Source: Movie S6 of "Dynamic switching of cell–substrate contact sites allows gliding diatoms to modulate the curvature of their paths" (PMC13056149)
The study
The authors examine how the raphid diatom Craspedostauros australis, a single cell in a rigid silica wall, glides over surfaces. Gliding uses adhesive strands secreted through slits in the wall (raphes); each valve, the face that meets the glass, has two raphe branches separated by a central nodule. They combine cell tracking, electron microscopy, interference reflection microscopy (IRM) and modelling.

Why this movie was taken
To image cell–substrate contact and cell movement together. Cells from culture, with no fluorescent label, glide on a coverslip (hydrophobically coated in the standard chambers) in artificial seawater. IRM (561 nm light, 60× objective) records interference between light reflected from the coverslip and from the cell wall; the signal depends on the cell-to-glass distance, and the paper reads black-and-white striated patches as contact. Single panel, stitched from tiled fields. Coloured circles and lines are software tracks of contact sites; colours only separate tracks. One cell is the subject; others may be in view. About 4 s per frame; printed clock 0 to 1106 s. Scale bar 50 µm.

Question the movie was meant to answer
Where does the cell contact the glass as it glides, and is this related to the shape of its path?

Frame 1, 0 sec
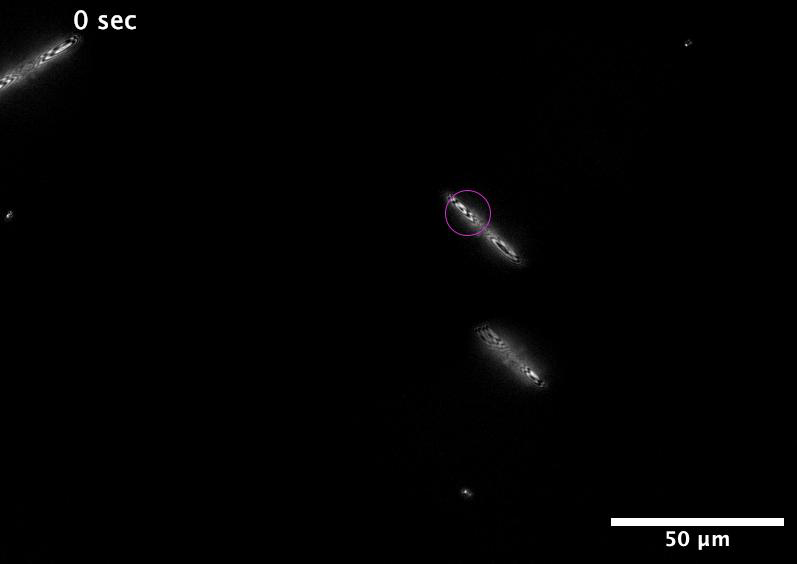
Each of these cells is a single *Craspedostauros australis* diatom whose silica wall cannot bend, so it cannot crawl by changing shape. In raphid diatoms, other work suggests that myosin motors running on actin bundles beneath the raphe pull on adhesive strands secreted through the slit. With the strands stuck to the glass, that pull drives the cell the opposite way. Each valve carries two raphe branches, one on either side of the central nodule, so a cell could in principle grip under its front half, its rear half or both. Where it grips should affect how the rigid body pivots, and so how its path curves. The movie tests this by following contact and position together.

At the start, the tracked cell, about 30 µm long, sits close to the glass under both halves: two striated patches flank a dimmer middle, matching two raphe branches separated by the nodule. Only one patch carries a track marker so far. The neighbouring cell also shows a patch toward each end, the broader one fainter, perhaps because that end is tilted or lies farther from the glass. IRM reports closeness, not adhesion or force, so either patch could be bearing traction or merely resting there. One frame cannot show whether the cell is gliding or which end leads.

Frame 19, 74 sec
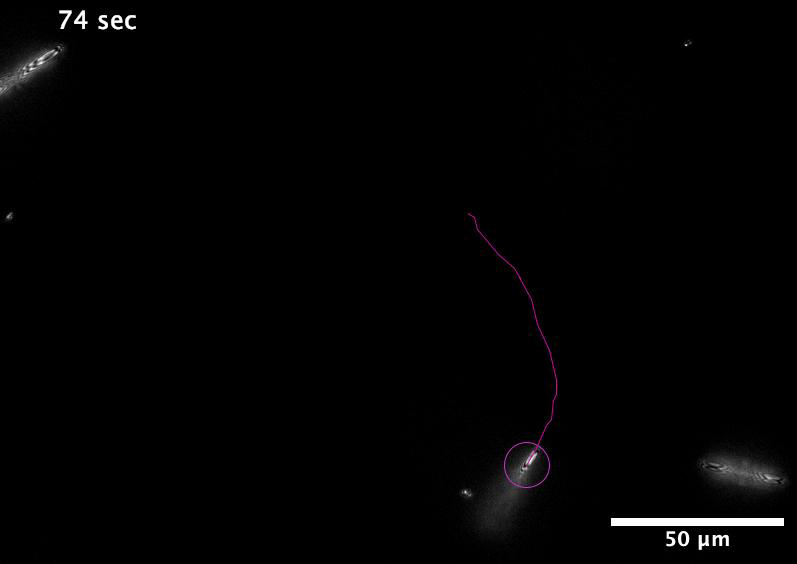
The cell is gliding with its rear half on the glass and its leading half raised for most of this interval, so one raphe branch is probably enough to propel it. By 12 s the front patch has given way to a diffuse glow ahead of the sharp rear patch. Both patches return briefly around 37 s, then only the rear one remains. The cell covers roughly 80 µm, about 1 µm/s, so myosin-driven strands at the rear raphe are probably pushing the rigid wall forward. Long strands from the raised half could still reach the glass unseen by IRM.

Its heading swings clockwise by about 80°, and the body turns with the path. A single rear grip may let the front swing about it, but contact number alone does not explain turning: the neighbour keeps patches at both ends, glides at similar speed and bends the opposite way. Raphe shape or uneven traction could set the direction.

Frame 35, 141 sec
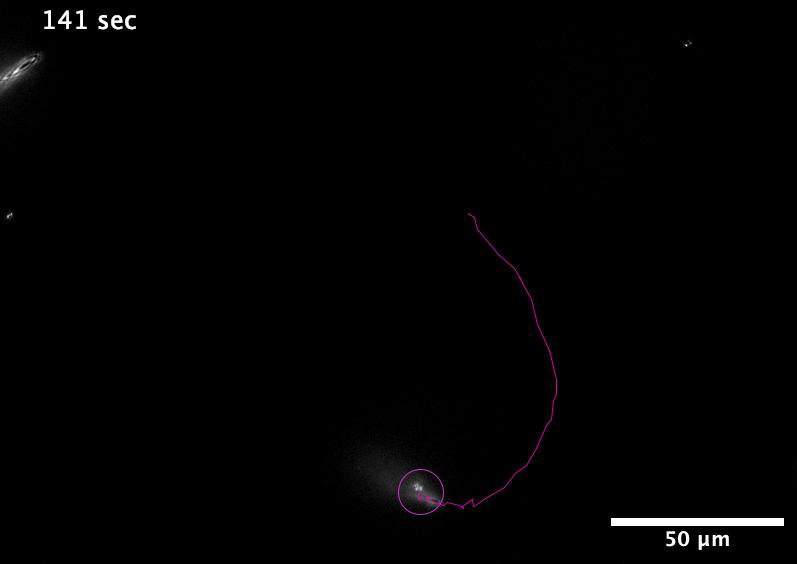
The cell keeps pushing from its single rear contact, but the push weakens while the body goes on pivoting, so its path tightens. It runs at about 1 µm/s until 87 s, then creeps at roughly 0.2–0.6 µm/s with uneven steps. It still turns clockwise by about 85°, a rate close to before, over less than half the distance. The raised half, a diffuse glow ahead, swings with the turn and shows no contact patch. In other raphid diatoms, partly attached cells also pivot about the trailing end (PMC11962607). This supports a rear pivot, though not what supplies the torque.

The grip itself flickers: the rear patch fades at 95–99 s, is finely fringed again from 103 to 137 s, and dims once more at 141 s, when the brightest spot beside it is a particle. Tilt or height is probably changing, and fewer engaged strands could explain the slowing, although the cell also creeps while the fringes are sharp.

That particle had sat still until the cell reached it, then starts moving. Either adhesive strands caught it or the turning wall pushed it; its drag could also slow the cell. The two-patch neighbour glides out of view.

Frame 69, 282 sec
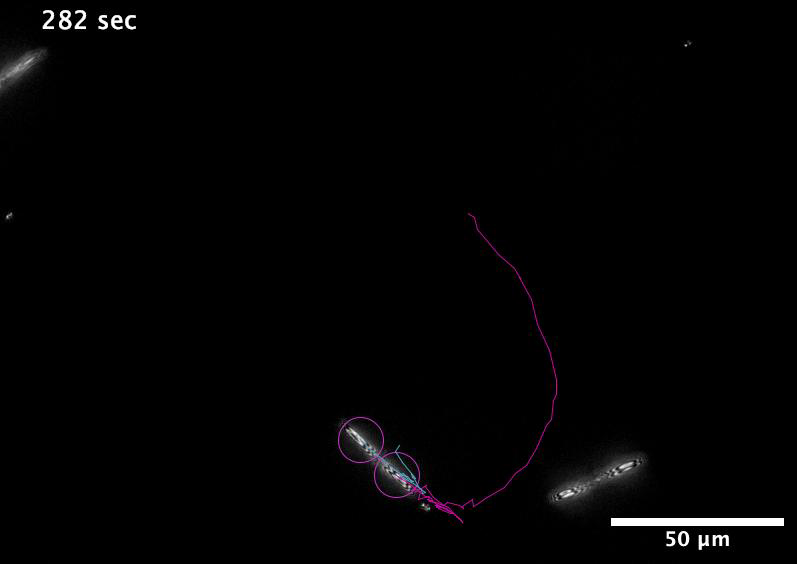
The cell pivots about 30° further on its rear contact until about 162 s, then brings both halves down, and its sweeping turn gives way to shuttling along its long axis. By 166 s the raised half has landed and striated patches lie under both raphe branches. The cell then backs up about 12 µm by 187 s, advances and dithers, and moves forward about 12 µm between 257 and 282 s, at roughly 0.5 µm/s. Its axis swings back about 20° counterclockwise as it lands and backs, then stays within about 10°. Two grips along a rigid wall probably resist pivoting.

The reversals suggest that net traction changes sign. In this species two labelled myosins sometimes run in opposite directions in the leading and trailing halves, mostly in slow cells with a fluctuating course (PMC11420354), so the two branches may be pulling against each other here. Motors may also switch direction together; IRM cannot tell these apart. Double contact alone does not stall gliding, since a passing cell with two patches covers about 50 µm in 25 s. The particle shifts during the backing, then stays put as the cell slides past.

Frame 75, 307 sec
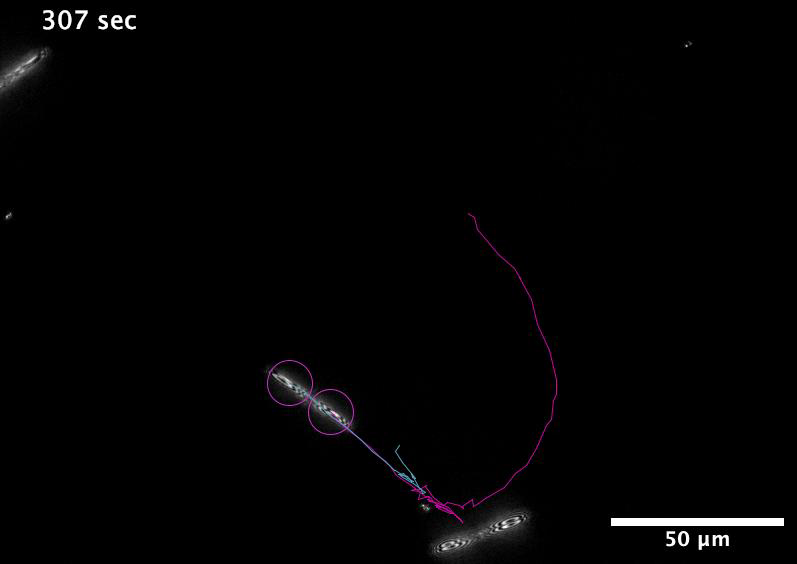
The cell breaks out of its shuttling and glides steadily forward with both halves on the glass. Both striated patches persist while it covers about 26 µm without a reversal, at roughly 0.8 µm/s at first and nearer 1.4 µm/s over the last 8 s. Two contacts therefore did not cause the stall. More likely, traction along the two raphe branches was opposed or kept switching before, and now adds up in one direction, though IRM shows only closeness, not force.

The path is nearly straight, and the rear contact retraces the front one, as expected if two grips hold a rigid wall in line with its motion. The axis drifts only about 10°, counterclockwise, against the clockwise sweep on one contact; perhaps the slight curve of the raphes or uneven traction sets this small bend. The neighbour, also on two patches, runs straight along its axis at about 1.5 µm/s, which supports the link between double contact and straight gliding, though its predecessor curved on two.

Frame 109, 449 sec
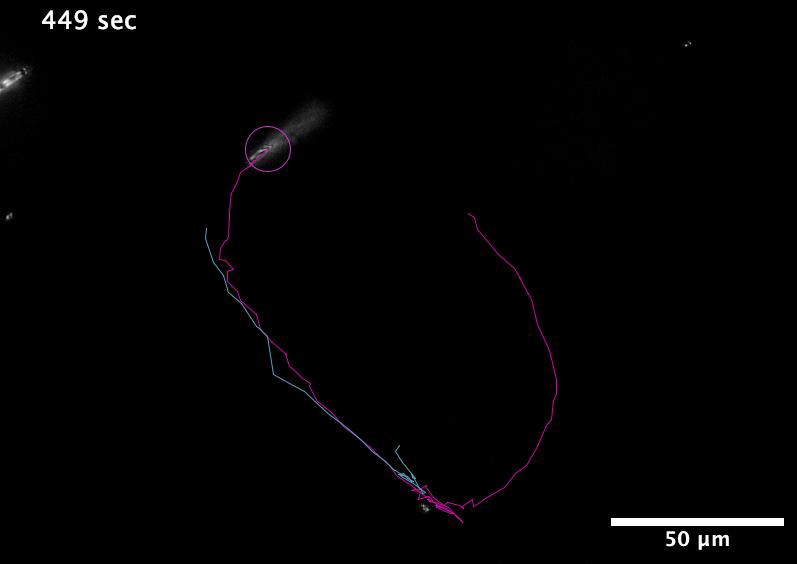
The cell lifts its leading half off the glass again, not in one step but in a series of lifts and landings, and its straight run bends into a second clockwise turn driven from the rear contact. The order is informative. The front half is a diffuse glow at 316–320 s, and the axis jumps about 15° clockwise at that first release. Weaker front fringes return at 324–332, 345–349 and 357 s, and the axis hardly changes until the last of these. After 361 s the front half stays off the glass, apart from faint approaches at 365–370 and 399 s, and the axis swings a further 90° or so by 449 s. Most of the turning therefore comes while the front is released, as expected if two contacts hold a rigid wall in line and one lets it pivot, although a lift at 336–340 s brought no turn.

Gliding survives the loss, so the rear raphe probably supplies enough traction. Speed runs at 0.6–0.8 µm/s, dips to about 0.4 µm/s with a small jog in the rear track between 378 and 403 s, then partly recovers.

Turning the same way twice hints at a built-in asymmetry, perhaps the curve of that raphe branch, rather than random swivelling. Two turns cannot settle this, and IRM cannot show whether strands still tether the raised half.

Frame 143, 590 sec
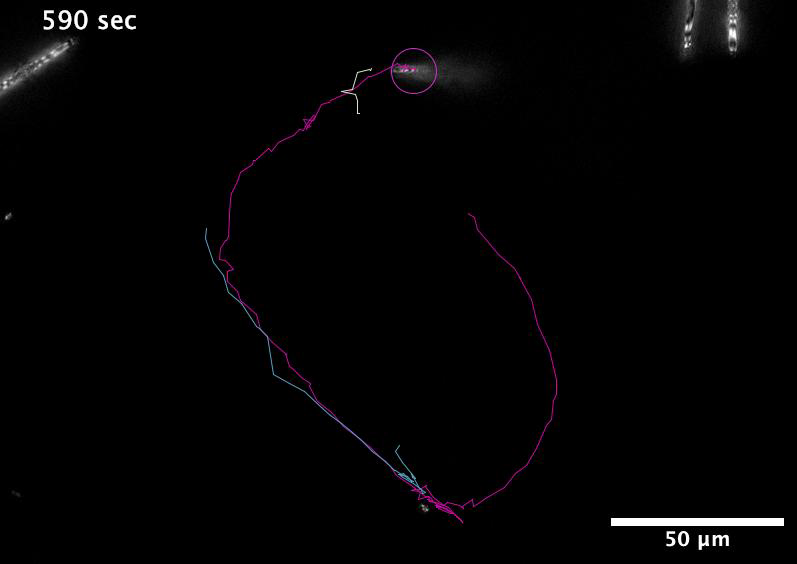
The cell stalls as its leading half dips toward the glass, lands that half firmly for a few seconds, then glides off and turns again once it lifts. The rear patch carries it about 11 µm by 474 s, then barely advances until 515 s, while its track tangles. From about 495 s the front half earns its own marker, but until 519 s its signal is mostly diffuse with weak grain: a close approach, perhaps a partial grip. From 524 to 536 s firm fringes lie under both halves.

The axis turns roughly 25° clockwise by 495 s and swings back about 25° counterclockwise as the front comes down. During firm double contact it then holds within about 2°, while the cell first advances some 7 µm along its axis and then stops. When the front lifts at 540 s the cell moves off at once, and the axis turns clockwise by about 40° by 590 s. The weak front contact did not lock the axis and the firm one did, so holding straight probably needs grip at both ends. The stop, ending as the front releases, would fit two branches pulling against each other, though IRM cannot show this.

On the rear contact the cell glides at about 0.7 µm/s, but it creeps only 3 µm after 565 s with its front half fainter, probably higher. Slowing therefore needs no front contact; rear traction can falter or reverse alone.

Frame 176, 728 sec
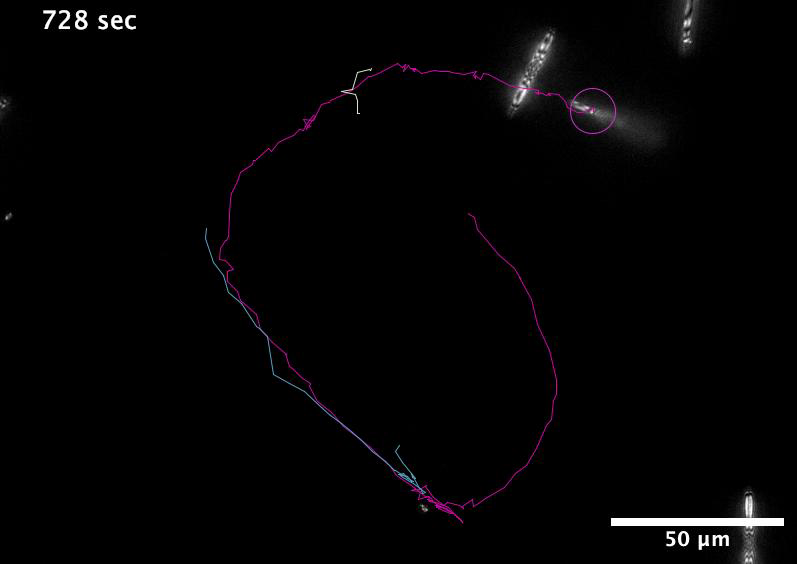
The cell keeps pushing on its rear contact with its leading half raised, but now it hardly turns. It recovers from its near-stall to a fairly steady 0.3–0.5 µm/s and covers about 50 µm, so traction along the rear raphe is probably weak but more sustained. Small jogs in the track near 636 s and after 707 s hint at brief slips or reversals of that pull, or at shifts of the rigid wall over its grip.

The axis turns only about 15° clockwise overall, with a roughly 10° overshoot near 682 s that swings back while the front is still a diffuse glow. During its earlier turn on one contact it swung 90° or more over a similar distance. One grip therefore permits pivoting without dictating it, and the torque must vary, perhaps with where strands engage within the rear patch. The backswing also shows that counterclockwise shifts need no visible front contact.

A neighbour with striated patches under both halves runs straight along its axis in bursts, between near-stops and about 1.9 µm/s, again linking double contact with straight gliding but not with a fixed speed.

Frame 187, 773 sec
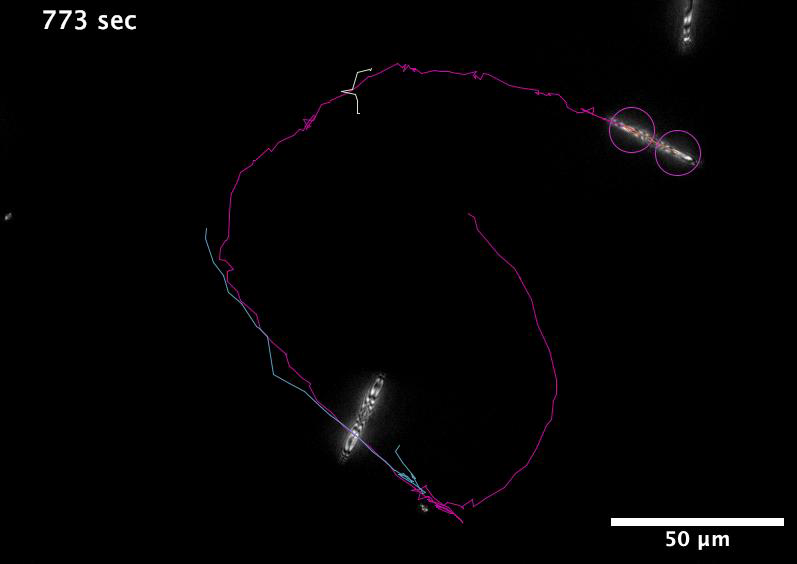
The cell sets its leading half back on the glass, and its creep on one contact gives way to a brief shuffle and then faster gliding on two. By 736 s the raised half has come down enough to earn a marker, still grainy; by 748 s firm fringes lie under both halves. Meanwhile the body backs up about 3–4 µm by 744 s, advances about 7 µm by 757 s, pauses, then covers 8–9 µm in the last 8 s, roughly 1 µm/s.

Landing followed by reversal echoes the earlier shuttling. The newly engaged front branch may pull against the rear until their traction aligns, though motors switching direction together would look the same. The axis stays within about 10°, again fitting two firm grips holding a rigid wall in line.

A neighbour on two patches runs straight along its axis at about 1.6–3.8 µm/s, while another with fringes, only partly in view, stays put. Contact thus permits gliding without setting its speed.

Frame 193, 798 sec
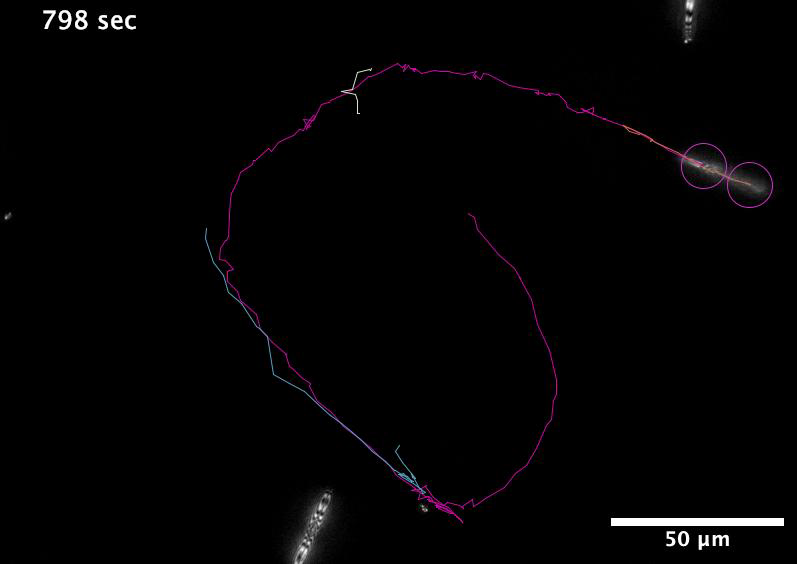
The cell glides steadily on two grips, hesitates, then lifts its front half again and speeds off without yet turning. With striated patches under both halves, it advances about 11 µm by 782 s, slows to roughly 1–2 µm over the next 8 s, then covers another 10 µm at about 1.2 µm/s. The front fringes hold through the pause and are a diffuse glow by 794 s, as motion resumes. Opposed traction between the branches could explain the stall, and releasing the front could end it. However, the neighbour, firmly on two patches, also slows around 786–790 s without lifting, so a pause need not involve release.

By 798 s the rear patch has also faded to weak grain, while the neighbours stay crisp, suggesting that the whole wall rises or tilts. Speed persists, so a few strands, perhaps spanning a wider gap, probably still transmit traction. The axis drifts only about 5° counterclockwise; if front release permits pivoting, any turn is still to come.

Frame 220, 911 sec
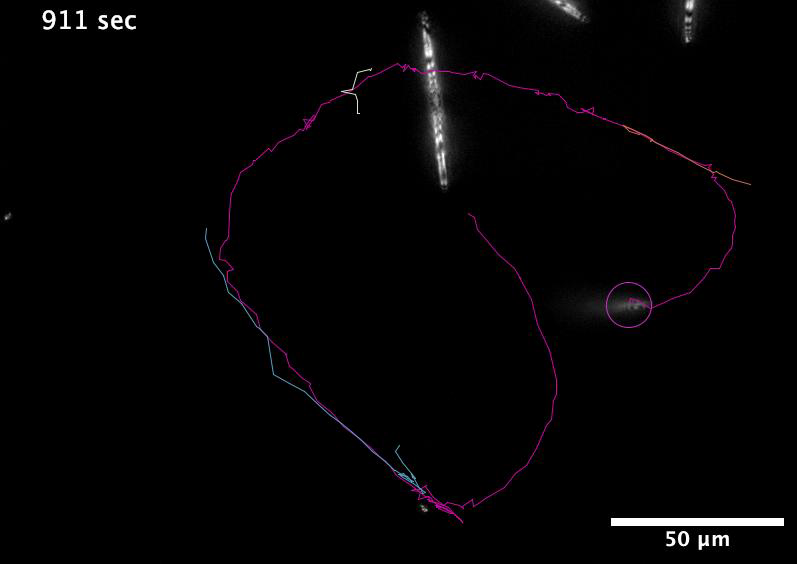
The cell now makes the turn that front release had allowed, pivoting on its rear contact through about 155–160° clockwise while covering roughly 60 µm. The leading half stays a diffuse glow throughout, and the rear patch, faint at 798 s, regains fringes by 815 s, so its fading was a brief lift or tilt.

The cell nearly pauses at first, creeping about 4 µm as it turns 15°, then glides at about 0.4–0.9 µm/s. The rear raphe branch is thus probably both propelling the wall and acting as its pivot. By 911 s the track has a small hook, hinting at a slip or short reversal, and the patch has dimmed again.

This third large clockwise sweep on one contact strengthens the case for a built-in bias, perhaps raphe curvature or off-axis traction. The nearly straight one-contact run before 728 s shows that this bias is not always expressed.

Two neighbours, fringed along their length, run straight at about 1.8 µm/s. One fringed body is about 50 µm long, possibly two cells in line.

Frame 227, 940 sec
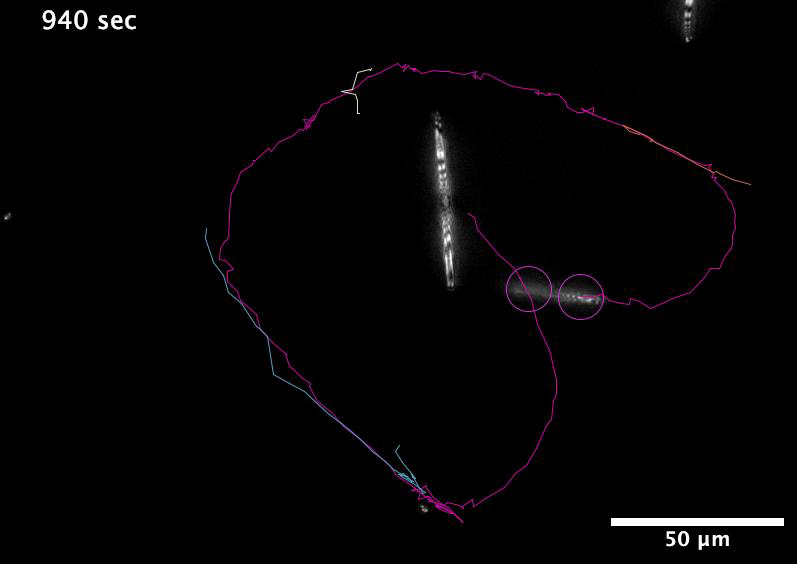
The cell recovers its rear grip and resumes gliding, then begins to lower its leading half. Fine fringes return under the rear by 915 s, so the dimming at 911 s was another brief lift or tilt. Traction from that raphe branch probably carries the cell about 14 µm, peaking near 1 µm/s and then falling to roughly 0.3–0.6 µm/s.

The raised half first swings about 20° clockwise by 923 s, then swings back about 10° by 931 s as its glow sharpens and nears the glass; the axis then holds within a few degrees. The front earns a marker by 940 s but stays diffuse, so it may be close or only partly gripping. Strands catching there could oppose the sweep, though an earlier backswing happened with no visible front contact.

The long neighbour runs straight with fringes under both halves, yet slows from about 2.5 to about 0.4 µm/s. Firm double contact thus fits a straight path but does not set speed. Its single dim middle now favours one long cell over two in line.

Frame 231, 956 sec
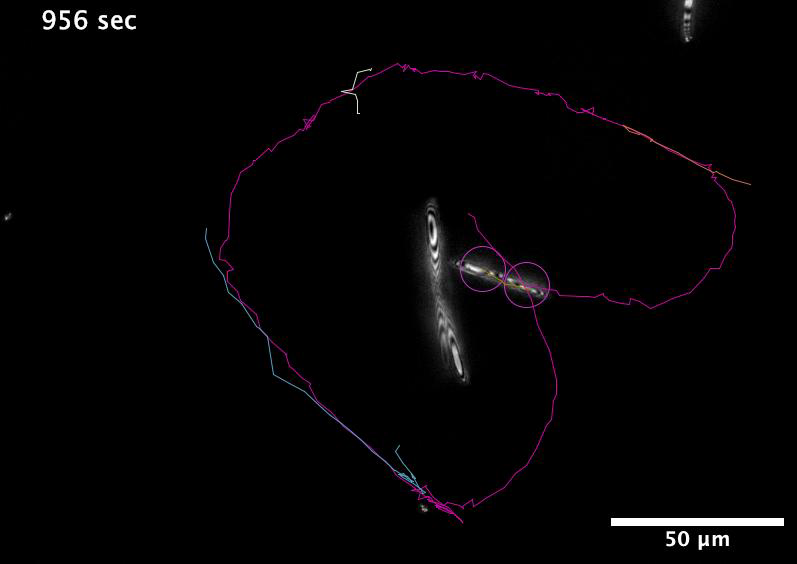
The cell shifts its closest contact from the rear raphe branch to the front, then brings both onto the glass. At 944 s the leading half has sharp fringes while the rear has blurred to a band with only weak grain, so the rigid wall has probably rocked forward like a see-saw. By 948 s both halves are fringed. The cell glides at about 1.5 µm/s through the shift, so the front branch probably pulls as it takes hold, though the rear may never have let go. It then advances only about 1 µm as the rear settles, perhaps while the branches pull unevenly, before speeding up again without reversing.

The axis holds within about 5° until 952 s, then turns roughly 10–12° clockwise by 956 s despite two fringed halves, so double contact limits pivoting but does not forbid it. The front tip is now within a few micrometres of the long neighbour, whose stripes become nested rings as it glides past, suggesting that its wall lifts or rolls. A collision or shared strands could have disturbed both, though IRM shows no touch. The neighbour's halves now look misaligned, which reopens the two-cell reading.

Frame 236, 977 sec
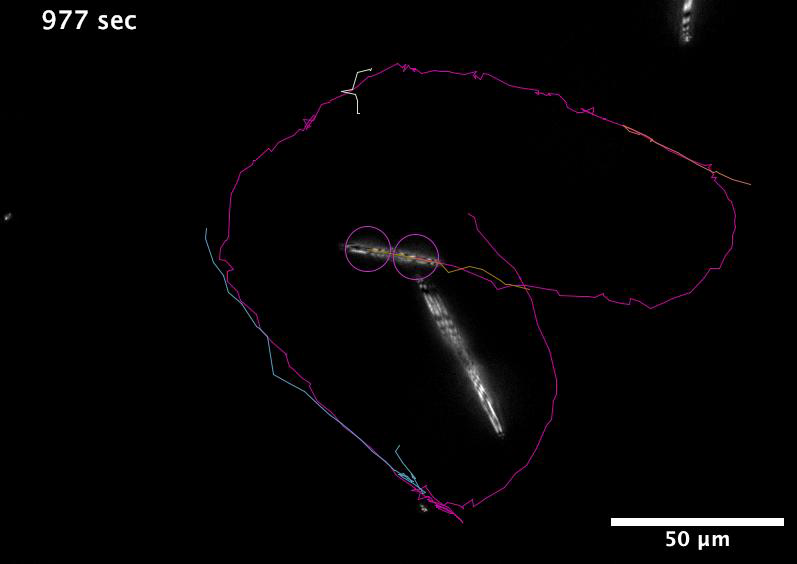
The cell, gripping under both raphe branches, probably shoulders past the long neighbour and then accelerates. While their walls lie within a few micrometres, it makes only about 0.7–1.3 µm/s and shifts slightly sideways near 965 s. Once its front clears the neighbour's trailing end after 969 s, it reaches about 2.6 µm/s, the fastest I have measured for it. Fringes persist under both halves, so the gain probably reflects lost drag or obstruction, or better-aligned traction, rather than a new contact.

The neighbour swings about 20° counterclockwise by 965 s, as a push on its rear half would produce, and its halves turn together. This favours one rigid unit, whether a long cell or a joined pair. Its rings give way to fine stripes from 969 s as it resettles, its axis holds, and it nearly stops by 977 s. Shared strands could also have coupled them.

The tracked cell's axis swings back about 10° counterclockwise between 969 and 973 s, reversing its turn before 956 s. That suggests a temporary deflection; its path is otherwise nearly straight on two grips.

